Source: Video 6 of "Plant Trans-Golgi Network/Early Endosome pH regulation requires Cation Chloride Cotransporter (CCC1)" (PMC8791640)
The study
The authors use Arabidopsis thaliana plants lacking CCC1, a membrane protein that carries chloride together with cations, to test what it does in root cells, in the trans-Golgi network/early endosome and in responses to salt and osmotic stress.

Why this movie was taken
It is one of four time-lapses of root hair elongation, comparing wildtype and ccc1 with and without added mannitol, which raises external osmolarity. This one shows the knockout (label: ccc1-1) with 150 mM mannitol. Seedlings were germinated in medium in one-well slides and grown vertically; the root maturation zone was filmed by light microscopy. Single panel, greyscale, no fluorescent marker. The printed clock runs from 0 to 398 min. Playback is 24 frames per second, 48 min per second, so about 2 min per frame (the methods give one image every 30 s for 6 h). Scale bar 100 µm.

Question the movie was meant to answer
How do root hairs of the ccc1 mutant elongate over time, and at what rate, when external osmolarity is raised with mannitol?

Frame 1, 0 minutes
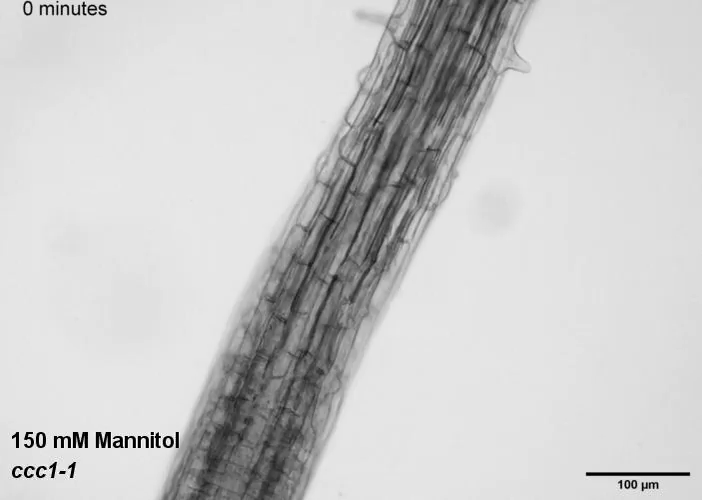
This Arabidopsis root is passing from elongation to differentiation, and its hair-forming epidermal cells (trichoblasts) are starting to build root hairs. The gradient of age is visible in the tissue: small, short cells lie toward the root tip, long cells with a dark central vascular cylinder lie shootward, and only this older end carries hairs. Two short hairs, roughly 25–35 µm, project there, while several epidermal cells just tipward show only low bulges, probably initiation sites.

From other work, a trichoblast marks a site with ROP GTPase, loosens the wall there, then switches to tip growth. Turgor stretches the soft apical wall while vesicles from the trans-Golgi network deliver membrane and wall material, and ion and water uptake sustain turgor as volume rises. Mannitol at 150 mM lowers the external water potential, so cells must accumulate solutes to keep a driving pressure. This mutant lacks CCC1, the cation chloride cotransporter, so the test is whether its hairs can still elongate, and how fast.

The epidermal cells look intact, with no obvious plasmolysis, consistent with seedlings having germinated in this medium and adjusted to it. A single frame cannot show whether the hairs are growing or stalled.

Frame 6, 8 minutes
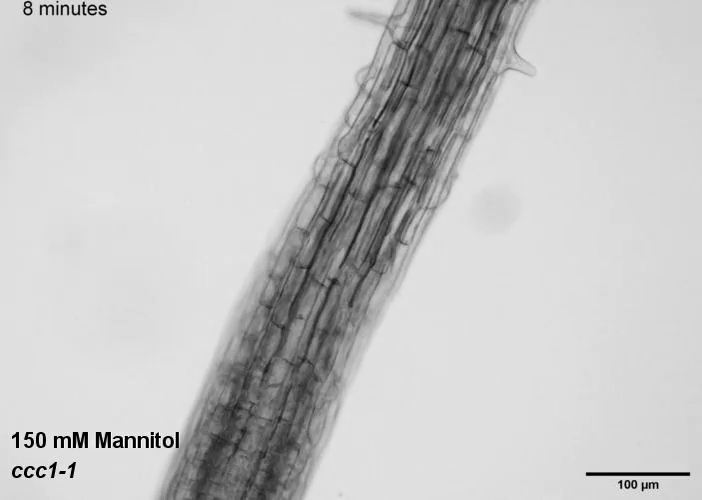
Both hairs are elongating, so these trichoblasts can sustain tip growth without CCC1 in 150 mM mannitol. Each tip has moved outward by about 6 µm in 8 minutes while its base stays almost in place, advancing a little in successive frames rather than in one jump. That gives about 0.7–0.8 µm per minute, a rough figure over so short a span. Wildtype hairs in ordinary medium are often reported at 1–2 µm per minute, but only the matched movies can show a mutant effect.

Steady extension implies that turgor still exceeds the yield threshold of the apical wall, and that enough solute, water and secretory vesicles reach the tip. Other transporters or stored solutes probably cover part of this need.

The younger bulges have changed too little to separate growth from slight root movement. Farther tipward the cells are lengthening along the root: cross-walls there slid about 7–10 µm toward the tip, against 2 µm or less beside the hairs. The tipward cells therefore expand diffusely while the older ones grow only at their hair tips, so water and solute uptake support both kinds of growth here. Focus also shifts and alters some wall detail.

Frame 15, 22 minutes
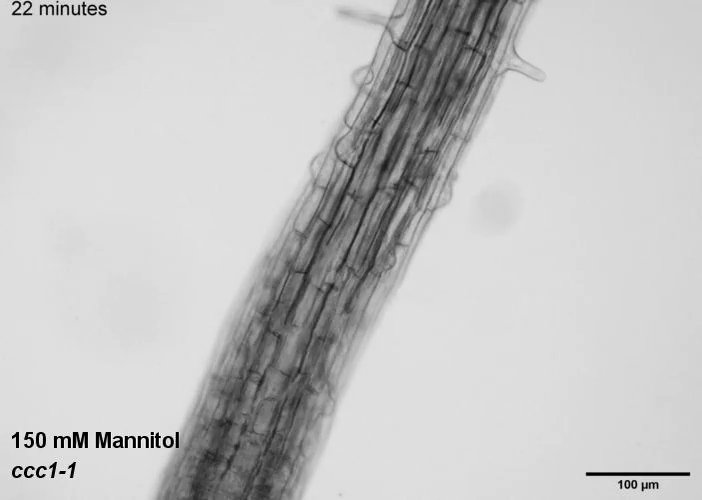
The two established hairs keep tip-growing at a nearly steady pace: each apex has moved roughly 10–12 µm farther out in 14 minutes, about 0.7–0.9 µm per minute, while the shanks keep a similar width. This supports the earlier rough rate and suggests that secretion, wall loosening and water entry remain confined to the tip and in balance.

Tipward, several trichoblasts are now clearly in initiation. Their domes have become rounder and project about 3–4 µm farther, so the growth left uncertain at 8 minutes was real. They advance more slowly than the hairs, as expected if their outer walls are still swelling locally before tip growth takes over. A rounded outline on the root face is probably another bulge, although focus makes it clearer.

The younger cells go on lengthening. Cross-walls slid about 10–17 µm tipward in that zone, about 5 µm beside the tipward bulges and hardly at all at the hair bases, so trichoblasts begin to bulge where diffuse elongation is running down.

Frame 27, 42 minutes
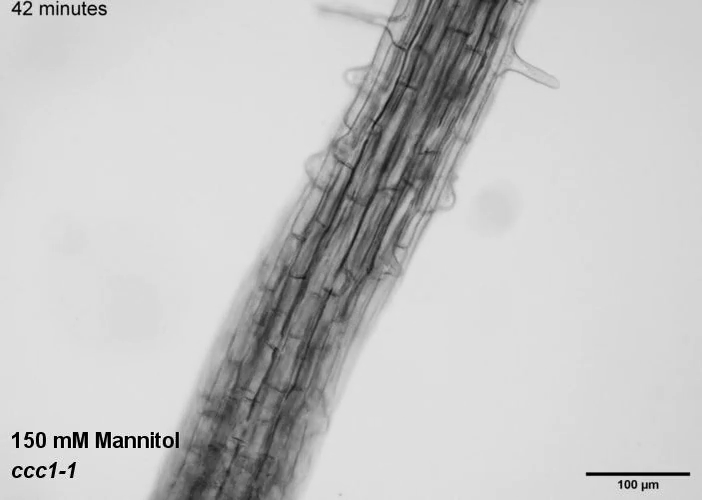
The two older hairs are still tip-growing steadily and show no sign of stalling from osmotic limitation. Over 20 minutes, one apex advanced about 16 µm and the other about 19 µm, or roughly 0.8 and 1.0 µm per minute, while their bases stayed put. The difference is small enough to come partly from hair angle or a blurred tip.

The younger trichoblasts are moving beyond simple swelling. The most shootward bulge has become a blunt nub, and others on both flanks project about 5–8 µm farther, at less than half the rate of the older hairs. The outline on the root face now points outward, confirming it as an initiating hair. These cells are probably narrowing secretion and wall loosening to a tip, although this movie cannot show that directly.

Tipward, cross-walls moved about 2–6 µm beside the bulges, 10–12 µm just beyond them and about 16–24 µm farther down. That gradient means the cells between are lengthening, and it excludes whole-root drift as the main cause. The cells that are bulging have almost finished this lengthwise growth.

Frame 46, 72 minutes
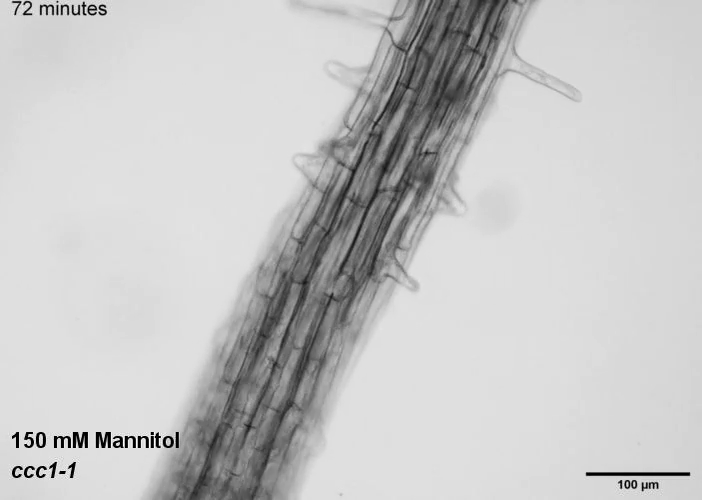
The younger trichoblasts have switched from bulging to tip growth, so cells lacking CCC1 can start new hairs in 150 mM mannitol as well as extend existing ones. Each broad dome now bears a narrower outgrowth, as expected if wall loosening and vesicle delivery have become restricted to a small apex. The transition is staggered. The hair on the root face advanced about 20–24 µm in 30 minutes, speeding up to roughly 0.9 µm per minute, while two neighbours gained only about 12 µm and still have broad bases.

Both older hairs gained about 25 µm, or 0.8 µm per minute. The one that had run slightly faster before has come level, so individual hairs vary a little in pace, and turgor and wall supply still show no sign of failing.

A rounded outline on the root face farther tipward is probably another initiation site. Cross-walls beyond it slid about 12–27 µm tipward, with the largest shifts nearest the root tip, against about 8 µm at its level, so the younger cells keep elongating.

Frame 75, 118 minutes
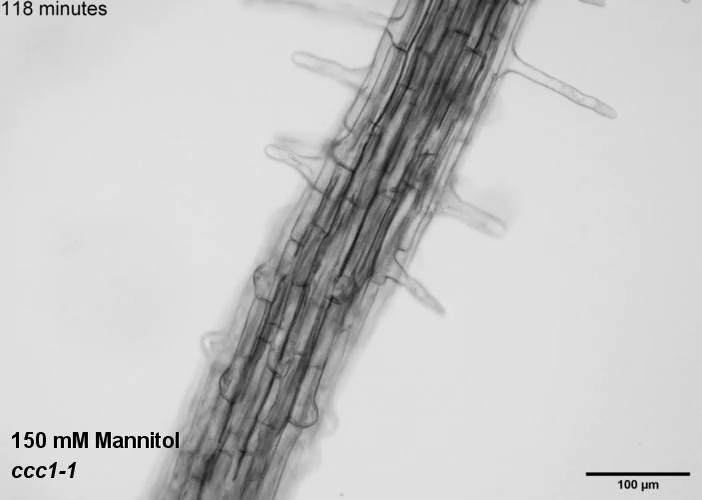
A new wave of trichoblasts has entered initiation tipward of the growing hairs, so ccc1 cells keep being recruited into hair formation in 150 mM mannitol. At least four rounded bulges are now clear on both flanks where the surface was nearly smooth. They swelled gradually, and sharper focus may exaggerate some. The best-resolved bulge sits at the tipward end of its cell, next to the cross-wall, the position that planar polarity (ROP patches guided partly by auxin in other work) normally sets. CCC1 is evidently not needed for that placement here.

The two slow neighbours noted at 72 minutes are now in established tip growth: hairs of this younger group gained roughly 30–43 µm in 46 minutes, or 0.6–0.9 µm per minute. The measurable older hair gained about 38 µm, still 0.8 µm per minute, so greater length has not yet slowed it. Water and solute uptake must therefore be keeping pace with its growing volume.

The root-face outline flagged at 72 minutes has not clearly lengthened; it may be growing along the viewing axis.

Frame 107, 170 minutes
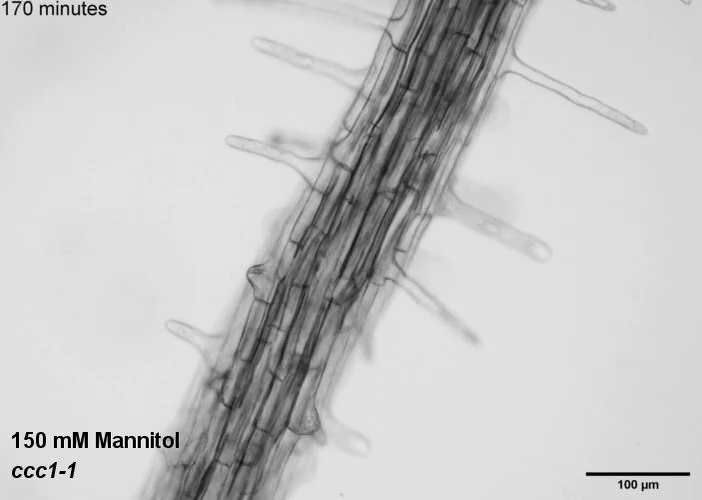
The newest wave of trichoblasts has split into fast and slow starters, and the fast ones have completed the switch to tip growth without CCC1. On each flank, one bulge drew out into a narrow tube, gaining roughly 35–40 µm in 52 minutes. The better-resolved one sped up from about 0.3 to 0.8 µm per minute, then held that pace. Another pointed hair has emerged tipward of the root-face outline.

Three neighbours lag: the sharp bulge beside its cross-wall and one on the opposite flank only recently formed small peaks, while a more shootward dome gained only about 7 µm. This cell lags despite being older, so commitment is not strictly in age order; apical ROP activity or secretion may be consolidating slowly there. Lengthwise elongation is nearly over in these cells: cross-walls slid at most about 5 µm tipward.

Hairs from the first younger group still grow at about 0.75–0.95 µm per minute. The best-resolved older hair, now about 150 µm long, slowed to 0.6–0.7, and the other old hair, partly cut by the field edge, slowed to a similar rate. The two oldest cells slow first while younger ones in the same mannitol do not, which suggests early maturation rather than a shared osmotic limit.

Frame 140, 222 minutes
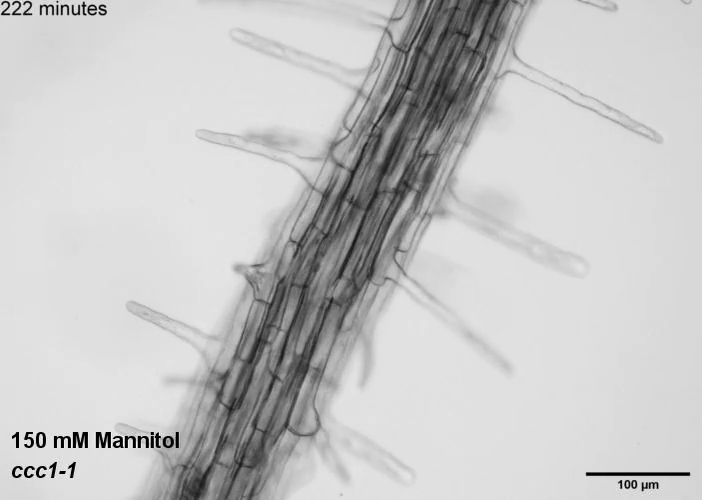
The hairs are now diverging by age: the oldest are winding down tip growth while young ones run at full speed. The best-resolved old hair, about 165 µm long, gained only about 17 µm in 52 minutes, falling from roughly 0.5 to 0.2 µm per minute. Two hairs of the first younger group have also slowed, to about 0.5–0.6 overall. Because younger hairs in the same mannitol still advance at 0.75–1.0, a general turgor loss seems unlikely. The slowing trichoblasts are probably reducing tip secretion or stiffening the apical wall as they mature; whether this comes early in ccc1 needs the matched movies.

The old hair still carries a dense cap at its apex, probably vesicle-rich cytoplasm, with clear vacuolar space behind it. Its growth has therefore fallen severalfold while the apical cytoplasm looks much as before.

Two of the lagging trichoblasts have now switched to tip growth: one drew out a roughly 35–40 µm tube, and the sharp bulge now bears another, partly out of focus. The shootward dome made only a narrow nub.

Cross-walls here stay put, so these cells have finished elongating lengthwise.

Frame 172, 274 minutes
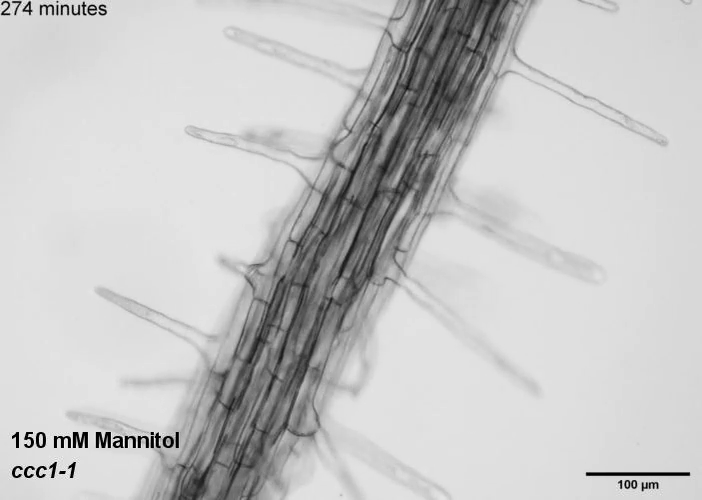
Root hair growth is now ending from the oldest hairs downward, while younger trichoblasts still elongate steadily without CCC1. The oldest measurable hair gained only about 5 µm in 52 minutes (0.1 µm per minute), nearly at its final length. Two hairs of the first younger group fell to about 0.1–0.2, and another to roughly 0.3. Several later hairs kept about 0.65–1.0, the youngest being among the fastest. Since all share the same mannitol, the age order favours maturation over general osmotic failure, although each hair's solute supply could still contribute.

Inside the nearly stopped old hair, the dense apical cap shrinks and turns granular only at the end of this interval, after growth had already slowed. Slowing thus comes before the loss of tip cytoplasm there. In several hairs a distinct body, probably the nucleus, lies about 40–60 µm behind the tip. In those still advancing it has moved forward with the tip, as the nucleus does in growing wildtype hairs, at 47–76 µm (PMC11178823).

The lagging shootward dome has finally made a short hair, gaining about 17 µm, so it was delayed rather than aborted. The sharp bulge clearly continues into a hair.

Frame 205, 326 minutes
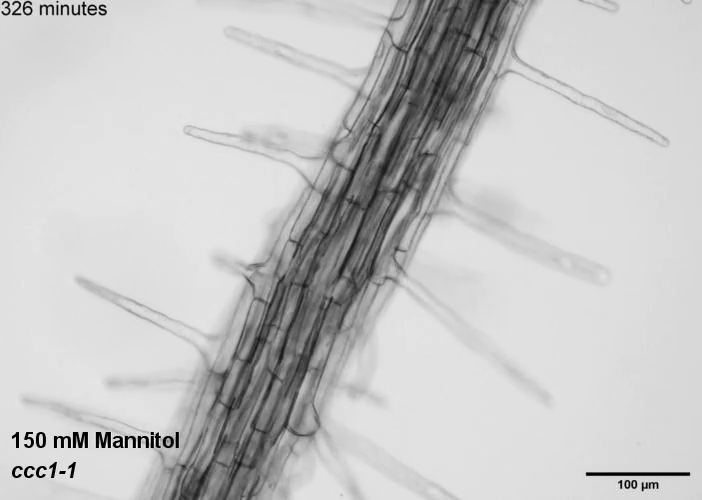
Root hair maturation has spread tipward: the oldest trichoblasts have stopped elongating, mid-aged ones are slowing, and the youngest still grow at full speed. The oldest measurable hair and two of the first younger group lengthened by 2 µm or less in 52 minutes. Their tubes stay straight and full, so nothing suggests they burst or lost turgor.

The stopped cells now rearrange inside. In the sharply focused ones the apex has cleared to the tip, probably because the vacuole fills it. In the oldest hair the body that had trailed the tip, probably the nucleus, has reversed and moved about 20 µm back toward the base; a second stopped hair shows a similar retreat. Loss of apical cytoplasm and nuclear retreat therefore follow the end of growth in these hairs.

The hair with the dense apex gained about 21 µm, slowing from roughly 0.6 to 0.3–0.4 µm per minute; its tip is drifting out of focus, which darkens it. The root-face hair of the first younger group managed only about 0.25. By contrast, the most tipward measurable hair gained about 45 µm at a steady 0.85–0.9, in the same mannitol and without CCC1.

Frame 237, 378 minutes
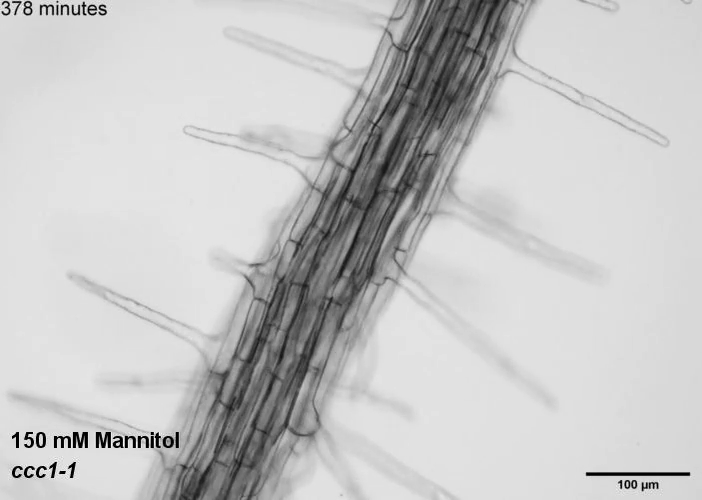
The slowdown of tip growth has now reached the younger trichoblasts, so elongation is winding down in almost every hair that can be followed. The most tipward measurable hair gained only about 14 µm in 52 minutes, mostly in the first half, down from 0.85–0.9 to roughly 0.3 µm per minute. The dense-apex hair gained about 9 µm and nearly stopped, and the root-face hair of the first younger group gained about 7 µm. A hair emerging from behind the root remains the exception, at about 0.5 µm per minute.

The trailing body, probably the nucleus, now turns back in more hairs. In a first-group hair that had just stopped it moved about 35 µm toward the base, and in the oldest hair it moved another 25 µm or so. In two slowing hairs it reversed only near the end of this interval. Each cell thus changes state when its own tip stops.

Many hairs are ending near 130–200 µm, after roughly three and a half to five hours of visible growth where the start was filmed. Maturation therefore still fits, but the youngest are slowing soon after older ones, so hours of imaging or a shared osmotic limit could contribute more than I allowed. Finished hairs stay straight and intact, so turgor probably persists.

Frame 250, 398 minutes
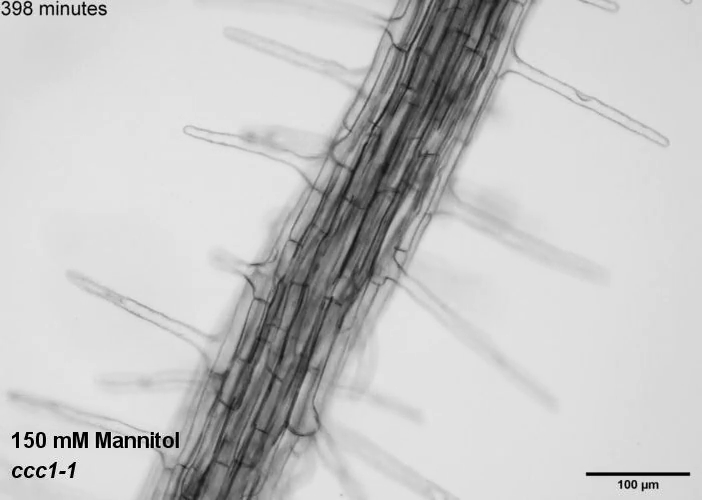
Tip growth has stopped in nearly every hair whose end can be followed, with gains of no more than about 1–2 µm in 20 minutes. The exception is the hair emerging from behind the root, which gained about 8–9 µm, or 0.4–0.5 µm per minute, slightly less than before. Its trichoblast still combines turgor, wall loosening and secretion in the same mannitol, so general osmotic failure or imaging damage becomes less likely as the sole cause of the arrest. Hair-specific maturation fits better, though local solute supply remains possible.

The finished cells appear alive. In the oldest hair, the body that had been travelling back from the tip, probably the nucleus, comes to lie against the side wall as a lens about 95 µm behind the tip, while the tube stays straight and full. In a first-group hair a similar body moves about another 10 µm toward the base. The dense-apex hair, now stopped, also begins to look clearer at its tip, though it is out of focus.

Overall, ccc1 trichoblasts in 150 mM mannitol initiate hairs and extend most of them at about 0.7–1.0 µm per minute for two to three hours before slowing. Only the matched wildtype and no-mannitol movies can show whether CCC1 loss alters that rate or final length.

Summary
Trichoblasts build root hairs by bulging at one site, then narrowing growth to the tip. In other work, turgor stretches the soft apical wall while trans-Golgi-derived vesicles supply material and ion uptake draws in water. At 0 minutes this *ccc1* root, in 150 mM mannitol, had two short hairs and tipward bulges. The hairs advanced about 0.8–0.9 µm per minute while younger cells swelled (42 minutes), then switched to tip growth by 72 minutes. A second wave was bulging by 118 minutes and had split into fast and slow starters by 170 minutes. Cross-walls slid tipward from the first minutes, so cells were also lengthening, and stayed put from about 170 minutes.

Growth ended broadly by age. The oldest measurable hair slowed after about 118 minutes and had nearly stopped by 274, at roughly 170 µm, while younger hairs continued at 0.65–1.0 µm per minute. As hairs stopped, a body that had followed the tip, probably the nucleus, moved back toward the base, and in-focus tips cleared. By 398 minutes, nearly every hair that could be followed had stopped; one emerging from behind the root still grew. Finished hairs stayed straight and intact, which argues against turgor collapse.

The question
This movie answers the question for this one root. *ccc1* hairs start with a slow bulge (roughly 0.2–0.4 µm per minute), hold about 0.7–1.0 for two to three hours, then decelerate to zero. Frames from 0 to 170 minutes show mostly steady growth, 170 to 274 the slowing of older hairs, and 274 to 398 the general arrest. Many hairs end near 130–200 µm. Tilt and blurred tips make individual rates approximate.

The companion movies, one root each, give a provisional comparison. Best 40-minute rates were about 1.0–1.5 µm per minute in wildtype without mannitol and 1.1–1.4 with it. *ccc1* without mannitol reached only about 0.5–0.8 and many hairs stopped short of 100 µm. So *ccc1* hairs do better with mannitol than without, but still run below wildtype. Wildtype hairs also stopped during filming, so arrest itself is not peculiar to the mutant. More roots are needed.

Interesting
The probable nucleus stayed about 40–60 µm behind growing tips, then reversed around the time its own hair stopped; in the oldest hair it travelled back roughly 50 µm in two hours. Wildtype nuclei also follow the growing tip, at 47–76 µm (PMC11178823). The reversal is clear in several hairs; the body's identity is a guess. Test with a nuclear marker in both genotypes.

In two sharply focused hairs the dense apex persisted while growth fell to about 0.1 µm per minute, and cleared only afterwards. Slowing therefore precedes vacuole filling of the apex there. Confidence is moderate, from few hairs. Test with tonoplast and secretory-vesicle markers.

One trichoblast bulged early and lagged for over an hour before making a hair of about 40 µm in view. The lag is well supported. The short length is not, because the hair went steadily out of focus and probably tilts out of plane. Weak commitment to tip growth is a guess. Test by imaging ROP2 in three dimensions and counting such hairs across genotypes.

Young hairs slowed soon after older ones, compressing the age order of arrest. A shared limit, such as solute supply or hours of imaging, may add to maturation. Confidence is low, since one hair kept growing. Test by starting imaging at different times, reducing light exposure, and measuring turgor or vacuolar ions.

